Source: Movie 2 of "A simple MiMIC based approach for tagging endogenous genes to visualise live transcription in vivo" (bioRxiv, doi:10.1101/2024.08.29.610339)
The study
The authors build Drosophila stocks that let MS2 or PP7 RNA stem loops be inserted by crossing into genes carrying a MiMIC insertion, plus stocks expressing fluorescent coat proteins that bind the loops, and test them by live imaging.

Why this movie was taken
It tests the PP7 version in the gene pxb. Males with 24xPP7 loops in the second intron of pxb were crossed to females that load their eggs with HisBFP and 2xPCP2xmCherry, so one of the two pxb alleles is tagged. A living embryo in nuclear cycle 14 was filmed by spinning disk confocal; the figure schematic places the imaged region in the anterior. Left: PCP-mCherry alone (magenta), the coat protein, which marks a transcription site as a punctum when bound to new PP7 RNA. Right: merge with HisBFP (blue, nuclei). The printed clock runs from 00m00s to 39m02s over 198 frames (about 12 s per frame; the methods give 20-25 s on average). The length of the scale bar (bottom right) is not stated for the movie. The bar above the clock appears to show progress.

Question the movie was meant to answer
Can transcription from the PP7-tagged pxb allele be detected in the living embryo, and if so where and when?

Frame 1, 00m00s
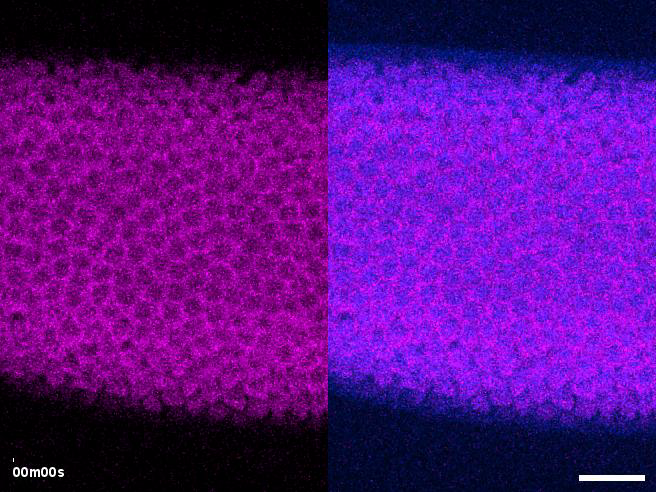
The embryo is a blastoderm in nuclear cycle 14, with a single layer of nuclei beneath its surface. In Drosophila generally, this cycle is when widespread zygotic transcription takes over from maternal supply, and membranes grow down between the nuclei to make cells. The mother stocked the egg with HisBFP, which binds chromatin, and PCP-mCherry, which is already present everywhere. The father supplied the tagged pxb allele, so each nucleus should carry one reportable copy. When RNA polymerase II transcribes through the second intron, the 24 PP7 hairpins fold and gather PCP-mCherry into a punctum at the gene. Because the loops are intronic, splicing and intron decay should remove the signal, so a punctum should report recent transcription rather than accumulated mRNA.

At this moment pxb shows no convincing transcription. PCP-mCherry fills the cytoplasm as a meshwork around darker, regularly packed nuclei, which HisBFP marks only faintly; its fine grain is noise-like, with no distinct punctum recurring from nucleus to nucleus. The low nuclear PCP may mean the nuclei have recently re-formed after mitosis 13 and are still importing it, though the fusion may simply enter nuclei poorly. Either pxb is silent, polymerase has not reached the loops, or sites are too weak to detect.

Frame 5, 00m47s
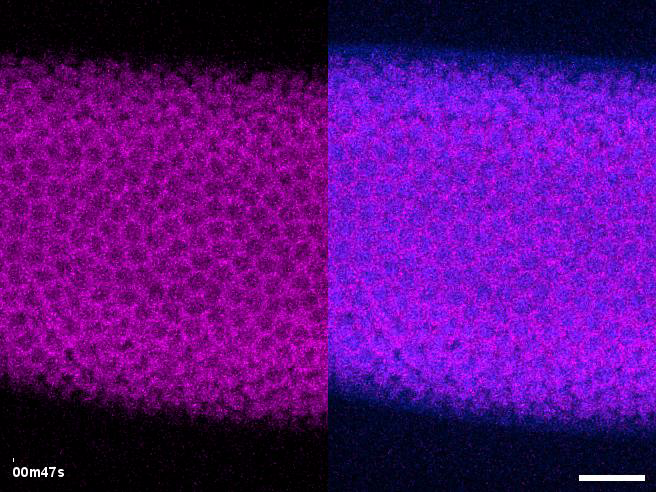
The pxb allele still gives no detectable transcription, and the blastoderm has not visibly changed over these 47 seconds. No PCP-mCherry spot persists within a nucleus or recurs across neighbouring nuclei; the bright grains change from one time point to the next, as noise would, rather than staying put like a gene locus. The nuclei keep their regular packing and show no sign of dividing, as expected for interphase of cycle 14.

This silence says little about the promoter yet. Polymerase in fly embryos typically covers roughly 1.5 to 3 kb per minute, so a polymerase that started during this interval could have travelled only a couple of kilobases, and several would probably have to carry loops at once to outshine the unbound PCP. The nuclei also remain darker than the cytoplasm, so this short interval cannot separate slow import from a coat protein that simply enters nuclei poorly.

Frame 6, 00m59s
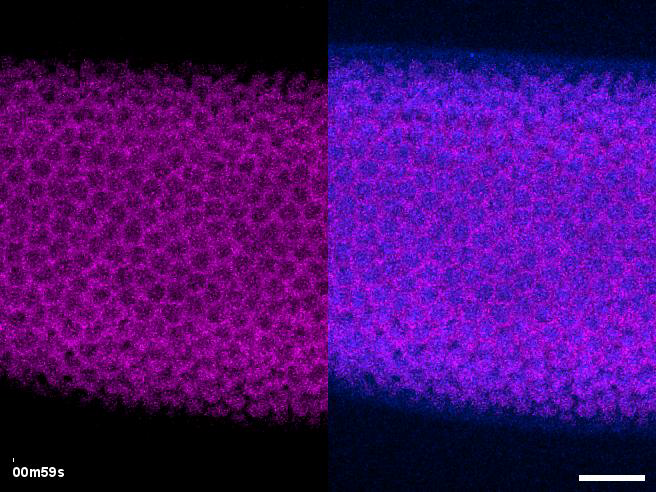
The pxb allele remains undetectable, and the blastoderm shows no real change over these 12 seconds. The PCP-poor areas look slightly crisper and coincide with HisBFP in the merge, confirming that they are nuclei with less coat protein than the surrounding cytoplasm. The nuclei did not export PCP in this step: the whole image darkens at once, including the empty space outside the embryo, while the absolute difference between nuclei and cytoplasm barely changes, so this is a shift in display level.

A few small gaps near the embryo's edge lack both PCP and HisBFP and were already there at 00m47s, so they are not nuclei. Many sit between rounded, PCP-filled bumps, so they are probably clefts between the domes over individual nuclei, although yolk or lipid inclusions remain possible.

No nucleus holds a PCP-mCherry spot that stands out from the grain. Twelve seconds would let polymerase cover only a few hundred bases at typical fly rates, so this adds little evidence on whether the promoter is active.

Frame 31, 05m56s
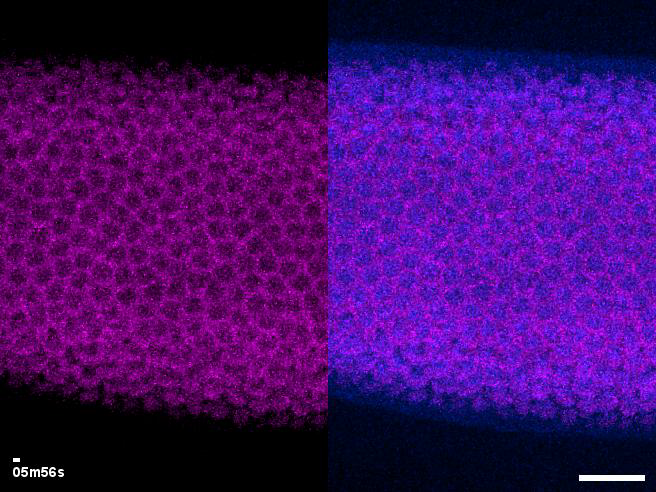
The tagged pxb allele still shows no detectable transcription nearly six minutes into the movie, and the blastoderm around it is essentially steady. The nuclei stay in interphase, keep the same spacing and are packed no more regularly than at 00m59s, so I see no sign that they are growing or rearranging. Along the embryo's margin, PCP fills rounded bumps, probably the cortical domes over individual nuclei, with clefts between them.

The nuclei remain poor in PCP, at roughly two thirds of the cytoplasmic level, and have not filled in since 00m59s. This weakens the slow-import idea and favours a fusion that enters nuclei inefficiently. At typical fly rates, polymerase could cover roughly 7 to 15 kb in this interval. The absence of puncta therefore argues more strongly against early activation here, but the promoter-to-loop distance is not given. A site would also have to shine about as brightly again as the coat protein around it to be seen reliably, so weak transcription could still be hidden.

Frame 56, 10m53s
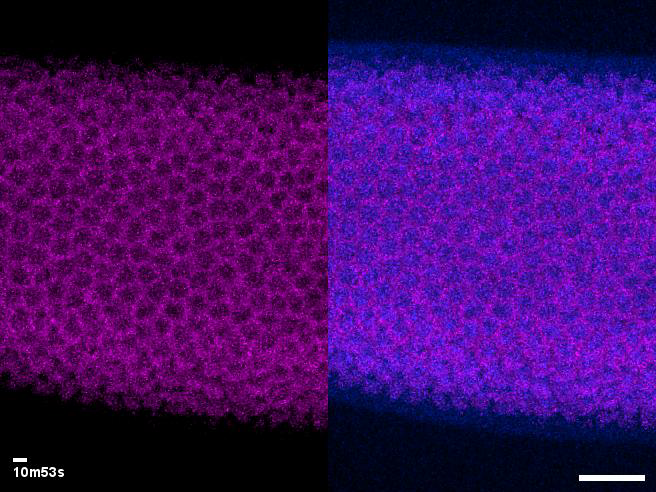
The tagged pxb allele still gives no clear transcription signal, but the first hints may be present. From about 8 minutes a faint PCP-mCherry point recurs at the same place in each of two nuclei. It barely rises above the grain and shows only when about a minute and a half is considered together. Noise should not keep returning to one spot, whereas a gene locus loaded with only a few polymerases would. Two faint points are not enough to call transcription, and a small aggregate would look the same.

The blastoderm stays in interphase. The rounded, PCP-filled bumps along its margin are as scalloped as at 05m56s, so the cortical domes have not visibly flattened. No membrane is labelled, so furrow growth cannot be followed.

The nuclei remain regularly packed and poorer in PCP-mCherry than the cytoplasm. After almost eleven minutes, this makes inefficient nuclear entry a still better explanation than unfinished import. Continued near-silence makes a short polymerase travel delay less likely to be the whole explanation; pxb is either inactive in most nuclei here or its output lies below the coat-protein background.

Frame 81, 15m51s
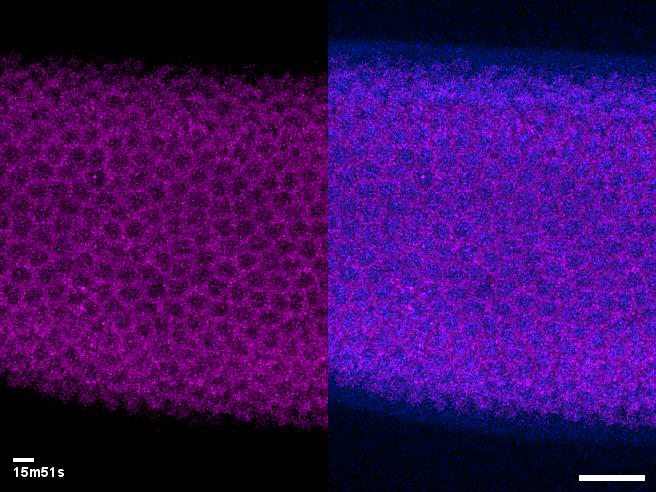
The tagged pxb allele now gives its first clear transcription signal, in a few nuclei. One PCP-mCherry spot appears at about 13m52s, a second about one nuclear diameter from it by 14m27s, and a third at 15m03s several nuclei away, well inside the margin. All three are still present at 15m51s. Two of them have lasted over a minute and one about two minutes, so they are not single-frame noise. The third lies within the PCP-poor interior of its nucleus, where a transcription site should be; the other two sit closer to nuclear borders.

Each spot would mean that several polymerases have carried PP7 loops through the second intron close together. The staggered onset would fit alleles firing independently, as is common in bursty transcription, though coat-protein aggregates could look similar. The three sites fall within about one nuclear width of a single line across the embryo, which hints at control by position, but three points cannot establish it.

The nuclei remain in interphase and regularly packed, and the margin is still finely scalloped.

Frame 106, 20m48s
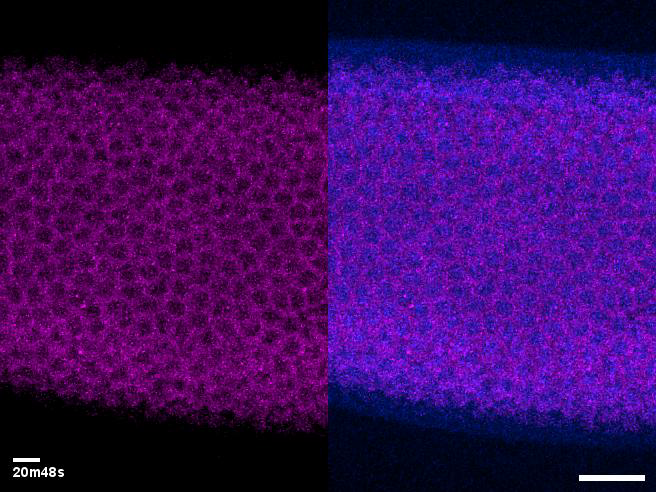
The tagged pxb sites switch on and off over minutes, and almost all of them fall in one narrow file across the embryo. The spot in the PCP-poor nucleus at 15m51s lasts about three and a half minutes, until roughly 18m30s, as a burst of transcription would. One of the other two early sites also lasts about three and a half minutes, and the second is still there at 20m48s, after more than six. If initiation stopped, the last polymerases would clear the intron and the spliced loops would decay, releasing the coat protein. A locus could instead have drifted out of the focal plane.

New PCP-mCherry puncta appear as the first ones fade, so about three are visible at any time. Over the interval they span roughly eight nuclear diameters across the embryo but only one or two along it. One other point, lasting about a minute, lies outside the file. Such alignment is not expected of noise or random aggregates, so pxb is probably firing in a sparse stripe, with different nuclei active at different moments. Several puncta sit at nuclear borders and cannot be assigned to a nucleus with certainty.

Most nuclei elsewhere are empty. All remain in interphase.

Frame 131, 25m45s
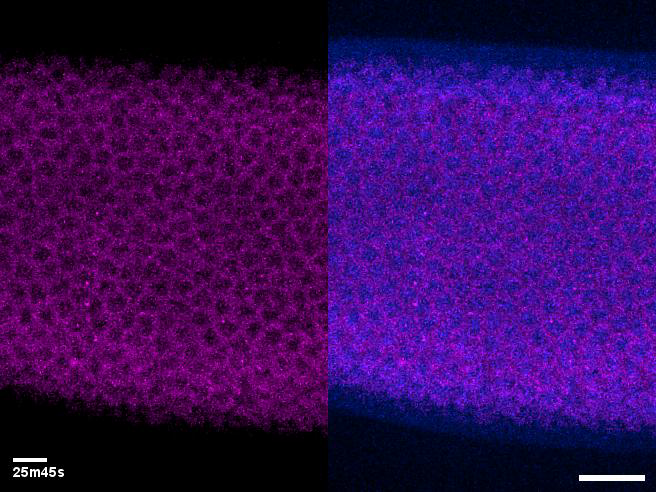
The pxb stripe fills in: more nuclei along the same file are now transcribing the tagged allele together. The number of distinct PCP-mCherry puncta in it rises from about three to about five between 20m48s and 24 minutes, while the file stays only one or two nuclei wide across the embryo's long axis. Several sites hold their positions for minutes. One, on since about 22m35s, is still bright, and another lights up again close to where a site had faded at about 17m26s, probably the same allele re-initiating. Persistence, alignment and reuse of the same place argue strongly against noise or random aggregates, although a few puncta sit at nuclear borders.

Such a stripe suggests that pxb reads anterior-posterior position, probably through gap or pair-rule factors that permit firing only within a thin band. The uneven brightness and gaps along it would fit bursts that are not synchronised between nuclei.

Six or seven nuclei away along the long axis, one site appears at 23m23s for about a minute and another from 24m46s. They may mark a second active region, but two points are too few to tell. Nuclei elsewhere remain in interphase and largely without puncta.

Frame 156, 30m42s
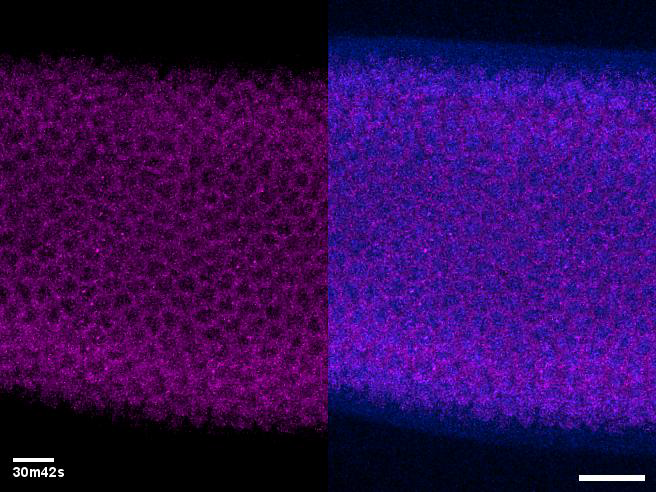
The pxb stripe persists for these five minutes, with nuclei within it taking turns, and a second band begins to form. In the first file, one PCP-mCherry site that was bright at 26m33s fades by 27m44s and is back in nearly the same place by 30m31s, so it probably marks one allele whose polymerase loading falls away for about three minutes and then resumes. A neighbouring site stays on almost throughout, so the alleles differ in how long they remain active. Movement through the focal plane could also make a site flicker.

Six or seven nuclei away along the long axis, a second group builds up from about one site to between two and three at a time. One site there lasts from 24m46s to about 30m19s and another has held its place since 26m45s. With newer sites at 27m44s, 28m44s and 30m31s, the group reaches about seven nuclear diameters across the embryo. Sites this long-lived and confined to one region are probably a second stripe, sparser than the first, which makes pair-rule input more plausible.

Nuclei between the bands remain in interphase and mostly silent. Because they carry the same tagged allele and coat protein, this contrast supports positional control of pxb.

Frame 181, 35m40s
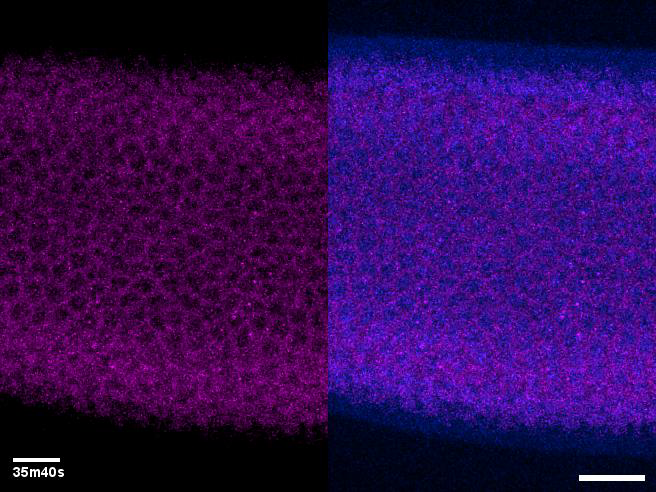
The second pxb band becomes the more active of the two, while transcription in the first becomes sparse. In the first file, about five or six PCP-mCherry puncta stand out near 32 minutes, but only about two at a time from 32m41s to now. In the second, the number rises from about two to about five by 34m40s. Some sites there have held their places for several minutes, and they form a loose band about two nuclei wide that covers only part of the embryo's width.

The two bands lie about six to seven nuclear diameters apart. Pair-rule stripes of ftz are about four cells wide and alternate with gaps (PMC8527495), a repeat of roughly eight cells, so the spacing here is comparable or slightly shorter. A pair-rule input is plausible, though two partial bands cannot establish it. The first band's decline could mean that its activators are fading or a repressor is arriving, or simply a lull between bursts; focal drift could also hide sites.

Nuclei between the bands remain in interphase and mostly silent.

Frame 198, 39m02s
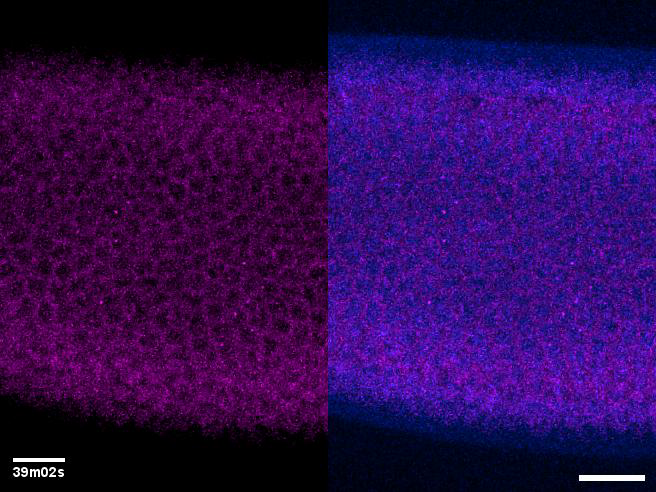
The first pxb stripe recovers while the second stays active, so its sparseness at 35m40s was a lull between bursts rather than a shutdown. The first file returns from about two to about four distinct PCP-mCherry puncta. One that was faint at 35m40s is bright from about 36m03s to 38m02s and then dims, another lights up from 36m39s, and five or six can be picked out along the line at 39m02s. This probably reflects polymerase re-initiating in different nuclei at different times, with each site fading as its loop-bearing introns are released and degraded.

The second band also persists, with about five puncta at a time recurring within the same few nuclei, so both bands are active together, as a periodic pair-rule input would allow. Two sparse bands still cannot prove that input.

Since filming began the nuclei have moved about one nuclear diameter along the long axis, mostly in the last 15 minutes, and the bands have travelled with them. Nuclei in other cycle 14 embryos also flow before gastrulation (PMC1794437), so this is probably tissue movement. Nuclei between the bands stay in interphase and mostly silent. The tagged pxb allele is therefore detectable, though weakly and intermittently: clear sites from about 14 minutes, a sparse stripe by about 20 and a second band from about 25.

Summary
The father's pxb allele carries PP7 loops in its second intron, and the mother's PCP-mCherry gathers on new loop RNA, so a nuclear punctum should report current transcription. The blastoderm remains in interphase of cycle 14 throughout, with no division. For nearly 14 minutes pxb gives no clear signal, apart from faint recurring points in two nuclei from about 8 minutes; free PCP fills the cytoplasm and stays low in nuclei. Clear sites appear at 13m52s, 14m27s and 15m03s, lasting from about three and a half to more than six minutes. By about 20 minutes nearly all sites fall in one transverse file one or two nuclei wide, which fills to about five puncta by 24 minutes. Within it, individual sites brighten and fade over minutes, and one place fires again after several minutes, as bursting alleles would. A second band, six to seven nuclei away, starts with single sites at 23m23s and 24m46s, is recognisable by about 30 minutes and holds about five puncta from 34m40s. The first band is sparse from 32m41s to 35m40s and then recovers, so both are active at 39m02s. Nuclei between them stay mostly silent, although they should carry the same allele. Position along the embryo therefore probably controls pxb, with gap or pair-rule factors as plausible inputs.

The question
The movie answers yes for detection and partly for where and when. Transcription is detectable, weakly and intermittently, with only a few sites per band at any moment. Its clearest location is the narrow transverse stripe, sparse from about 14 minutes, recognisable by 20m48s and fullest near 24 and 32 minutes. The second band, from about 25 minutes, is looser but persistent (30m42s to 39m02s). The frames at 00m00s and 05m56s show no convincing sites. Alignment, persistence and reuse of the same places are the main evidence, because some spots lie at nuclear borders. A companion movie of pxb tagged with both MS2 and PP7 supports this: PP7 puncta form a similar stripe there, and MS2 signal accompanies many of them more often than expected by chance. No loop-free control is shown, so individual aggregates cannot be excluded. Times count from the start of filming, not from mitosis 13. A site had to be about as bright again as the surrounding coat protein to be seen reliably, so weak earlier transcription could be hidden.

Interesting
1. The second band's first sites come about 10 minutes after the first band's. Its enhancer input might arrive later, or its early sites might fall below detection. I am confident of the order of visible sites in this embryo but unsure of the cause. Filming several embryos, with an even-skipped reporter to give position, would test it; pair-rule mutants would test the input.

2. Sites within a stripe flicker out of step, and one place in the first file fires at about 14 to 17, 23 to 27 and 30 to 32 minutes. This could mean that positional factors set which nuclei may fire, while promoter bursting sets when. I am moderately sure, since movement through focus could mimic it. Tracking sites in deeper z-stacks, with both alleles tagged in different colours, would separate nucleus-wide from allele-specific fluctuations.

3. PCP-mCherry never fills the nuclei, falling from about 0.65 to 0.57 of the cytoplasmic level, and it is also low in nuclei in the companion Race-PP7 movie, so this is probably a property of the fusion. Low nuclear supply could reduce background but also limit loop occupancy. After a display shift at 00m59s, PCP also dims steadily, by nearly half; bleaching or protein loss could explain that. I am confident of the pattern, not the cause. Coat proteins with a nuclear localisation signal exist for MS2 (PMC7982776); an equivalent for PCP, varied dose and lower exposure would test these.

